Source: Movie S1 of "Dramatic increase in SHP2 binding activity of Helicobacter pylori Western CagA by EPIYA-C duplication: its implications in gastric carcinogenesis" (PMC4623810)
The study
The authors compare versions of the bacterial protein CagA that carry different numbers of a repeated segment, EPIYA-C, which is the binding site for SHP2. They measure binding with purified proteins, then express the CagA versions in AGS human gastric epithelial cells and examine the cells' behaviour.

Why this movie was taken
It is the control of a set of three. AGS cells were transiently transfected with a control vector; the two companion movies show cells given CagA with one or two EPIYA-C segments. Imaging is by differential interference contrast microscopy, in greyscale, with no fluorescent marker, so transfected cells cannot be told from untransfected ones. Single panel, 120 frames, one every 3 min for 6 h, starting 12 h after transfection. No scale bar or clock is given.

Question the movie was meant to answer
How do AGS cells without CagA look and move over these 6 h, as a baseline for comparison with the CagA-expressing cells?

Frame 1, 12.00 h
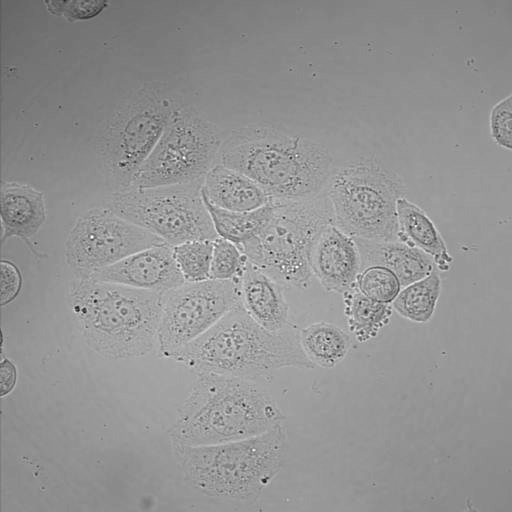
AGS gastric epithelial cells sit here as a loose island of about twenty, with a few lone cells around it, and they provide the baseline for judging CagA. In such cells, actin polymerisation pushes out thin lamellae, integrin adhesions hold them to the substrate, and myosin pulls the rear in. Turnover of those adhesions depends partly on focal adhesion kinase. From other work, CagA phosphorylated on its EPIYA motifs binds and activates SHP2, which disturbs this kinase and the cytoskeleton and draws cells out into the long "hummingbird" shape. Without CagA, that push should be absent.

At 12 h after transfection, most cells are well spread: they have broad, very thin margins facing open substrate, oval nuclei with nucleoli, and granules gathered around the nucleus. Neighbours meet along straight borders, although AGS cells are reported to lack functional E-cadherin, so these contacts may be weak. None has a hummingbird-like extension; a lone cell's thin tail is probably a retraction fibre.

The population is mixed. Several cells are compact, a central pair has beaded edges, and one cell is covered in blebs, suggesting strong cortical contraction, perhaps from stress, early death or recent division. The smooth, round cell beside it could be mitotic or detaching; later frames should decide.

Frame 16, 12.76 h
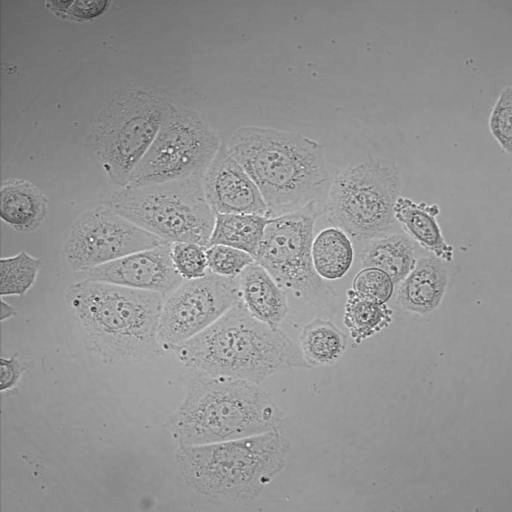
One cell on the right of the island has probably entered mitosis. It stayed attached and tapered until 12.61 h, but is a smooth oval by 12.66 h and shows no distinct nucleus by 12.76 h. In mitosis, adhesions loosen while cortical actomyosin tension and osmotic pressure round the cell up; a later split would confirm this. The round cell beside the blebbing one was not yet settled at the start: it draws out a short taper at about 12.25–12.40 h, then loses it and is smooth and round, still undivided, so mitosis is possible but unproven there. At the left margin, a smooth round cell divides: it is whole at 12.20 h and two touching daughters by 12.25 h, though the field edge cuts across them. The more visible daughter is already an angular, spreading cell by 12.76 h, so re-attachment takes less than half an hour here.

Blebbing is partly reversible: the right-hand cell of the beaded pair becomes smoother, whereas the blebbing cell below the round one persists and the outer right cell blebs more. The wedge-shaped central cell becomes four-sided as its neighbours shift. The lone cell's tail has gone, fitting a retraction fibre. Most broad cells barely travel, and no hummingbird elongation appears.

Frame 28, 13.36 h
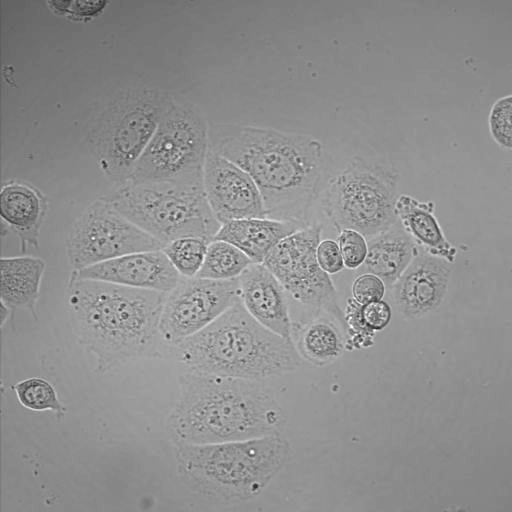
The rounded cell on the right of the island completes mitosis, confirming the earlier call. It goes from oval to circular by about 13.06 h, stays whole at 13.26 h, and is two adjacent daughters by 13.36 h. The slow phase fits spindle assembly and chromosome alignment; after anaphase, an actomyosin ring probably makes the cut within minutes.

The undecided round cell probably divided too. Between 13.16 and 13.21 h it abruptly becomes smaller as a similar-sized sphere appears over the blebbing neighbour. Each sphere is about four-fifths of the earlier diameter, close to what halving the volume predicts. Rounding of that neighbour is less likely, since its blebs persist beneath. The cell had lost its last taper only at about 12.45 h, so its rounded phase of about 45 min is close to the 40 min of the cell nearby.

The left cell of the central beaded pair loses its blebs and flattens into a wedge against its neighbours. The pair may therefore be earlier daughters re-spreading rather than stressed cells.

A small lone cell crawls in from the left edge with short pointed ends, but no cell shows hummingbird elongation.

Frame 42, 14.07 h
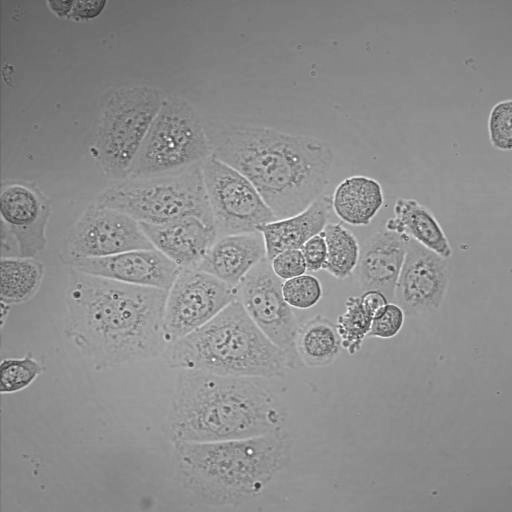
Mitosis now dominates the right half of the island. The broad cell beside the new daughters withdraws its thin margins within about 6 min, becoming a teardrop by 13.46 h. It rounds up by 13.71 h and is two daughters by 13.97 h. Its fast retraction suggests abrupt adhesion release under cortical tension. The next broad cell along stays spread at 13.97 h but is a large sphere without a distinct nucleus at 14.07 h, probably entering mitosis, though only division would exclude detachment.

The earlier sisters diverge: one flattens and widens while the other blebs, so blebbing can accompany mitotic exit here. Of the paired spheres, one swings round to the free side from about 13.66 h and flattens against the substrate, while the other stays perched on the blebbing neighbour. This supports the inferred division and suggests that access to substrate decides which sister re-spreads first. Both central beaded-pair cells have spread thin, strengthening the re-spreading reading.

The four-sided cell sharpens to a point, then extends toward vacated substrate. The small lone cell reverses toward the left edge, elongating briefly before shortening, unlike a sustained hummingbird extension.

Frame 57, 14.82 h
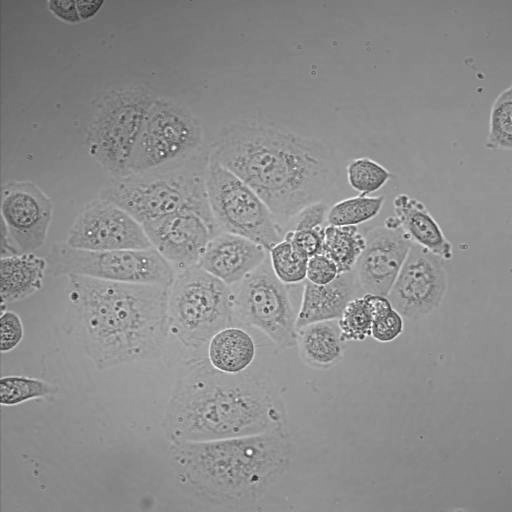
Division confirms that the large sphere at the island's right was mitotic. A faint band across it at 14.22–14.32 h is probably its metaphase plate. It is still whole at 14.42 h but two daughters by 14.57 h; these move apart and taper by 14.82 h, joined by a thin strand that may be a midbody bridge or a retraction fibre.

A broad cell in the lower island retracts its margins between 14.32 and 14.42 h and rounds into an undivided sphere, probably the next mitosis.

Re-spreading after division is uneven. One daughter of the 13.97 h division becomes a thin four-sided cell while its sister stays compact. The earlier daughter noted as flattening now blebs heavily, and the cell spreading beside the old blebbing cell rounds up again, so those gains were reversible. At the left edge, the daughter of the 12.25 h division, which had spread smoothly, is also covered in blebs from about 14.2 h. Contractility is probably outcompeting adhesion in these cells. The four-sided central cell draws its body together, but its extension stays behind as a thin lamella attached beside the new daughters, so contraction there did not release the adhesions.

The lone left-edge cell elongates, but that is within its earlier fluctuations, and no sustained hummingbird shape appears.

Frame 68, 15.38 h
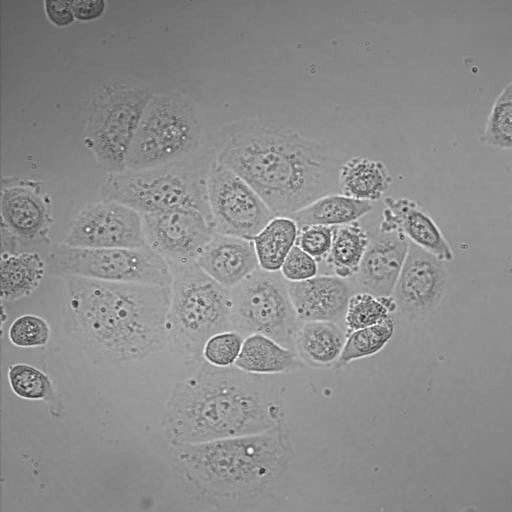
The lower-island sphere divides, confirming it was mitotic: still whole at 14.92 h, it is two daughters by 15.03 h. Re-attachment is again asymmetric. One sister becomes angular by 15.18 h and then draws to a point along the substrate, while the other stays compact.

The daughters of the 14.57 h division diverge the same way. The upper one, a smooth teardrop, blebs all over by 15.03 h and stays so, while its sister lengthens with thin tapered ends. Adhesion probably wins over cortical contraction in one sister and loses in the other. A rounded cell beside the old blebbing cell also flattens into a wedge.

The central cell refills its lamella and extends at both ends by 15.03 h, then retracts to an oval by 15.38 h; its small neighbour spreads to a point and also withdraws. The lone left-edge cell shortens, leaving a thin tail. Such short-lived elongation belongs to this baseline, so hummingbird scoring should depend on persistence. The broad cells stay spread with little net travel. At the left edge, the daughter of the 12.25 h division keeps blebbing for a second hour, and the spread cell above it raises a few small beads near 15.38 h.

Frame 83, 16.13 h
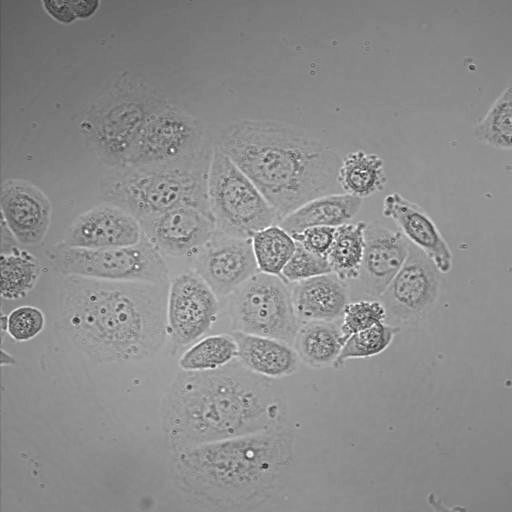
The lower-island sisters resolve their asymmetry: the compact one flattens from about 15.63 h while its pointed partner withdraws its tip, leaving two similar spread ovals by 16.13 h. So one sister was slower to re-attach rather than failing to. A short thin link between them is probably a midbody bridge.

Adhesion also gains at the island's centre, where the small compact cell spreads into a thin triangle. Blebbing varies in how long it lasts: the upper spread cell at the left edge loses its few beads by 15.53 h, but the cell below it still blebs heavily after about two hours, as does the upper daughter of the 14.57 h division after one. The wedge beside the old blebbing cell retracts to a dome by 15.73 h, then re-extends by 16.13 h, repeating this spread-and-contract cycle.

A broad cell just above the sisters draws in its margins between 16.03 and 16.13 h; its nucleus is still visible, so mitotic entry is only possible.

The lone cell elongates briefly, then leaves the field. The outer right cell stays spindle-shaped throughout, with blebs at its ends, so persistence alone cannot define a hummingbird; extension length matters too.

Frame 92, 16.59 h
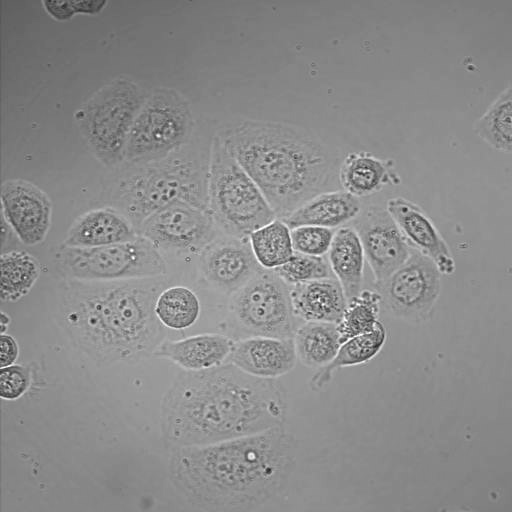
The broad cell just above the lower sisters has almost certainly entered mitosis, strengthening the earlier tentative call. It detaches its thin margins to become a smooth oval by 16.24 h, then tightens to a sphere by 16.44 h. A faint band across it is probably the metaphase plate, but it remains undivided at 16.59 h.

Right of centre, the two daughters of the 13.36 h division are at last re-spreading, about three hours after they formed. One has blebbed heavily since about 14.2 h; it still blebs at 16.44 h, is smooth by 16.54 h and tapers along its neighbours by 16.59 h, and its compact sister also smooths. As they calm, both daughters of the 13.97 h division, which had spread smoothly, begin to bleb: the thin triangular one from about 16.24 h and the broader one below it from about 16.5 h. Blebbing is thus a reversible state here, probably reflecting local loss of membrane–cortex attachment under myosin tension.

The left lower sister flattens and sends out a thin pointed margin. The wedge beside the old blebbing cell draws in its outer tip while extending a tail with a broadened end past its former margin, suggesting protrusion rather than a retraction fibre. Its persistence will matter for hummingbird scoring.

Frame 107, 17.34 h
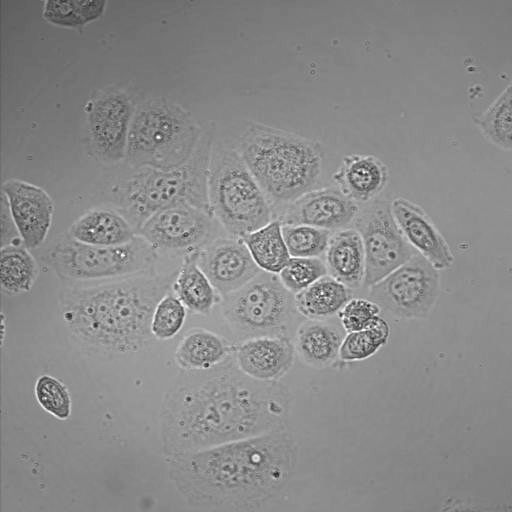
The sphere above the lower sisters completes mitosis, confirming that call: it is two daughters by 16.74 h. Both taper by 16.94 h while staying in contact, but the upper one rounds again at 17.09 h before spreading thin, ruffled margins by 17.34 h. Early adhesion here seems to be won by repeated attempts.

The broader daughter of the 13.97 h division, right of centre, is covered in large blebs from 16.74 to about 17.14 h. They then shrink; small ones remain at 17.29 h and its margin is almost smooth by 17.34 h. This recovery argues against death and fits the cortex re-forming beneath the blebs. The outer spindle cell also loses its end blebs, whereas the upper daughter of the 14.57 h division and the left-edge cell still bleb.

Pointed extensions again fail to last. The wedge's tail is gone by 16.74 h, and the left lower sister withdraws its tip. A lone cell crawls in from the left edge, alternating between spindle and oval.

The large upper broad cell draws in its margin and its nuclear outline fades by 17.34 h, possibly mitotic entry.

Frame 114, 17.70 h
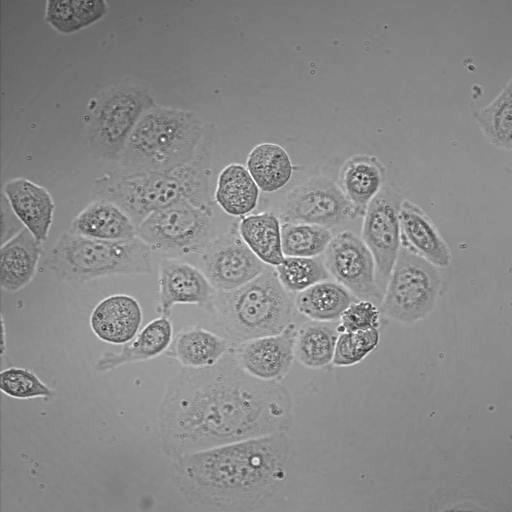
Three broad cells leave the substrate almost together, probably all entering mitosis. The upper one, flagged earlier, pulls in its thin margins within about 3 min and is a smooth sphere by 17.55 h; a faint band inside it at 17.60 h may be a metaphase plate. Its left neighbour follows, retracting by 17.55 h and rounding by 17.70 h, so the two touching spheres are separate cells, not daughters. The large lower-left cell rounds more gradually and loses its visible nucleoli. None has divided yet.

Beside that last cell, the lower daughter of the 16.74 h division becomes a spindle by 17.40 h, as its neighbour withdraws, and extends a long process with a broadened end from about 17.45 h. The process forks and shortens near 17.65 h, then reaches out again. A narrow bridge still joins the cell to its sister. Freed space may permit this protrusion, but a re-spreading daughter might elongate anyway; it looks hummingbird-like without CagA, so its persistence matters.

Elongation also begins at the island's right, where a broad cell narrows into a tall wedge between its neighbours. The left-edge cell smooths and spreads after about three hours of blebbing, and the upper daughter of the 14.57 h division loses most of its blebs by 17.70 h, again showing reversibility.

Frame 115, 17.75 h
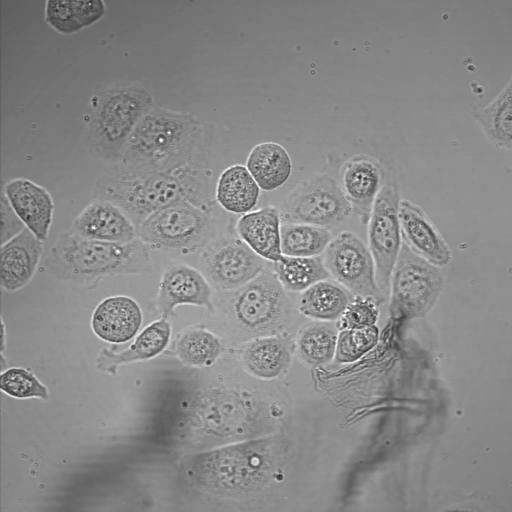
The three rounded cells remain undivided, which fits an ongoing mitosis: 3 min is short compared with the rounded phase of earlier divisions here. All three keep smooth, tense outlines, and the two touching spheres stay in contact. The central cell below them broadens its upper end against the left sphere, where there had been only a thin strand.

Beside the lower-left sphere, the spindle cell keeps its process but does not lengthen it. The broadened end becomes ragged and forked, suggesting that actin-driven protrusion is still probing the substrate, with the tip not yet stably anchored. The angular cell above it stays joined by a narrow contact, its free edge drawn into a smoother arc, probably under contractile tension.

The wrinkled sheet and blurred shadows across the lower field appear within one frame and lie partly out of focus, so they are probably drifting material rather than cell protrusions; cells beneath look unchanged where visible.

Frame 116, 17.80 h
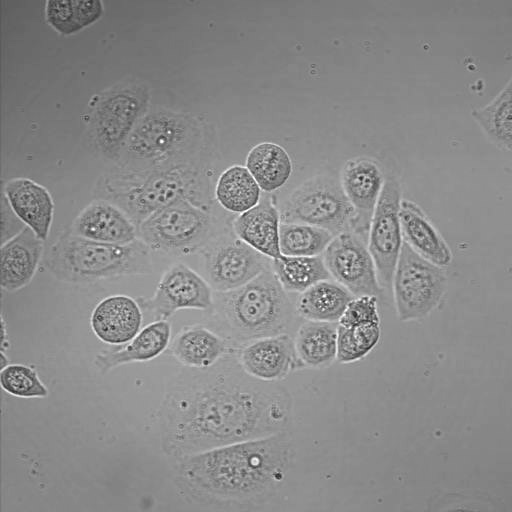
The three rounded cells remain undivided with smooth, tense outlines, consistent with ongoing mitosis, but only division would confirm it. The wrinkled sheet and most of the shadows have gone, supporting drifting material, and the cells beneath were not visibly disturbed.

On the island's right, the narrowing cell is now the longest in the field. It is drawn out thin at both ends between its neighbours and spans about three nuclear lengths, more than the cell with the process. Squeezing by spreading neighbours could shape it as well as active protrusion, and it again shows that marked elongation does not require CagA.

The spindle cell keeps its process at about the same length, but the forked tip thins, so its protrusions are probably being withdrawn while the shaft stays attached. A few minutes of persistence do not make this a stable hummingbird extension. Its angular sister extends a thin, ruffled margin toward the lower-left sphere, suggesting that it too is exploring freed substrate. The central cell also widens its thin upper margin beside the left sphere.

In the old blebbing pair, the upper cell's round blebs are less distinct, while the lower one keeps its tapered end on the substrate.

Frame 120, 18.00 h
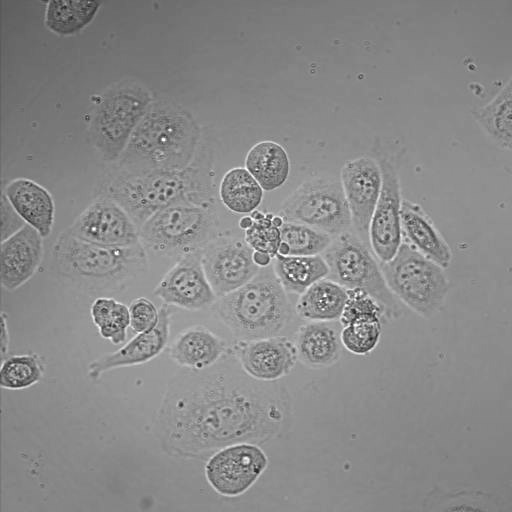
The lower-left sphere completes mitosis, confirming that call. It elongates by 17.90 h, probably in anaphase, and is two touching daughters by 17.95 h. By 18.00 h one is deeply lobed while its sister stays smooth, the same uneven cortical control seen after earlier divisions. Both upper spheres remain undivided, but a central band, clearer in the upper one, supports metaphase.

The central cell contracts to a smooth teardrop by 17.95 h, then within 3 min shrinks and bursts into large spherical blebs. Such sudden, whole-cell blebbing could be the onset of apoptosis, though earlier blebbing here reversed and the recording ends too soon to tell.

The broad lowest cell retracts into a smooth oval, probably entering mitosis.

The spindle cell keeps its process and broadened tip. The whole cell lengthens, but the body follows the tip and the rear is drawn out toward its sister, so the process itself is no longer than at 17.70 h. The narrow right-hand cell pulls up its lower end by 18.00 h while keeping its upper taper. Beside it, the upper daughter of the 14.57 h division, which blebbed for more than two hours, flattens into a smooth tapered cell. Without CagA, this baseline combines little net travel with frequent division, blebbing and occasional elongation, so the comparison needs extension frequency, length and duration.

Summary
AGS cells balance integrin adhesion and actin protrusion against myosin-driven cortical tension; these molecules are known from other work, not labelled here. Over 12–18 h the broad cells stayed thinly spread, and those whose nuclei could be followed moved less than about one nuclear length, while the island was remodelled mainly by division. Cells withdrew their margins, rounded up and split, usually about 30–40 min after retraction: divisions were seen by 12.25 (left edge), 13.36, 13.97, 14.57, 15.03, 16.74 and 17.95 h, plus a probable one near 13.21 h. Daughters re-spread unevenly, often blebbing first. Blebbing lasted under an hour in one cell (about 16.5–17.34 h) but two to three hours in others (a 13.36 h daughter, the upper 14.57 h daughter, a left-edge cell). All of these recovered, which argues against death in them; one cell at the island's right blebbed throughout. Pointed extensions mostly retracted, but from about 17.45 h a daughter of the 16.74 h division pushed out a process beside a rounding neighbour, and a broad cell at the right narrowed to about three nuclear lengths by 17.80 h. At 18.00 h two upper spheres and the lowest cell were rounded but undivided, and a central cell had suddenly blebbed all over, possibly in early apoptosis.

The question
Partly answered. For this one island, the baseline is clear: without CagA, most cells are broad or compact, keep their neighbours and travel little (compare 12.00, 14.07, 16.13 and 18.00 h). Shape changes come mainly from mitotic rounding, blebbing and re-spreading. Elongation is occasional and usually brief; the exceptions are the outer right spindle cell, elongated throughout, and two late cases, the process from about 17.45 h and the narrow right-hand cell from about 17.70 h, both still tapered when recording ended. No cell clearly exceeded about three nuclear lengths, whereas in the companion movie with two EPIYA-C segments one cell already spans roughly five at 12 h, if the magnification is the same. The movie cannot show which cells took up the vector, covers one field without a scale bar, and cannot by itself show what CagA changes. That needs the companion movies, scored for extension frequency, length and duration.

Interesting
1. Sisters often re-attach unequally: after the 14.57 h division one lengthened within an hour while the other blebbed until about 17.7 h, then spread too. The lag looks like a delay, not a fixed fate. It could reflect unequal inheritance of adhesions or cortex, or simply differing access to substrate. The asymmetry is clear, its cause unknown. Test: image paxillin and myosin through division, on isolated micropatterns.

2. A rounding cell may release its neighbour to protrude: the spindle cell extended as the lower-left cell withdrew (17.40–17.50 h). Low to moderate confidence, from one example in a newly divided daughter that was re-spreading anyway. Loss of contact inhibition or a tension change could explain it. Test: ablate or detach single neighbours, and compare extension rates with and without Rac inhibition.

3. Three broad cells withdrew their margins nearly together, at about 17.40 (two cells) and 17.55 h, and the lowest followed near 17.95 h. This could be chance, shared cell-cycle timing after transfection, or kinship. Low confidence. Test: FUCCI reporters and lineage tracking across many fields, with untransfected controls, against random timing.

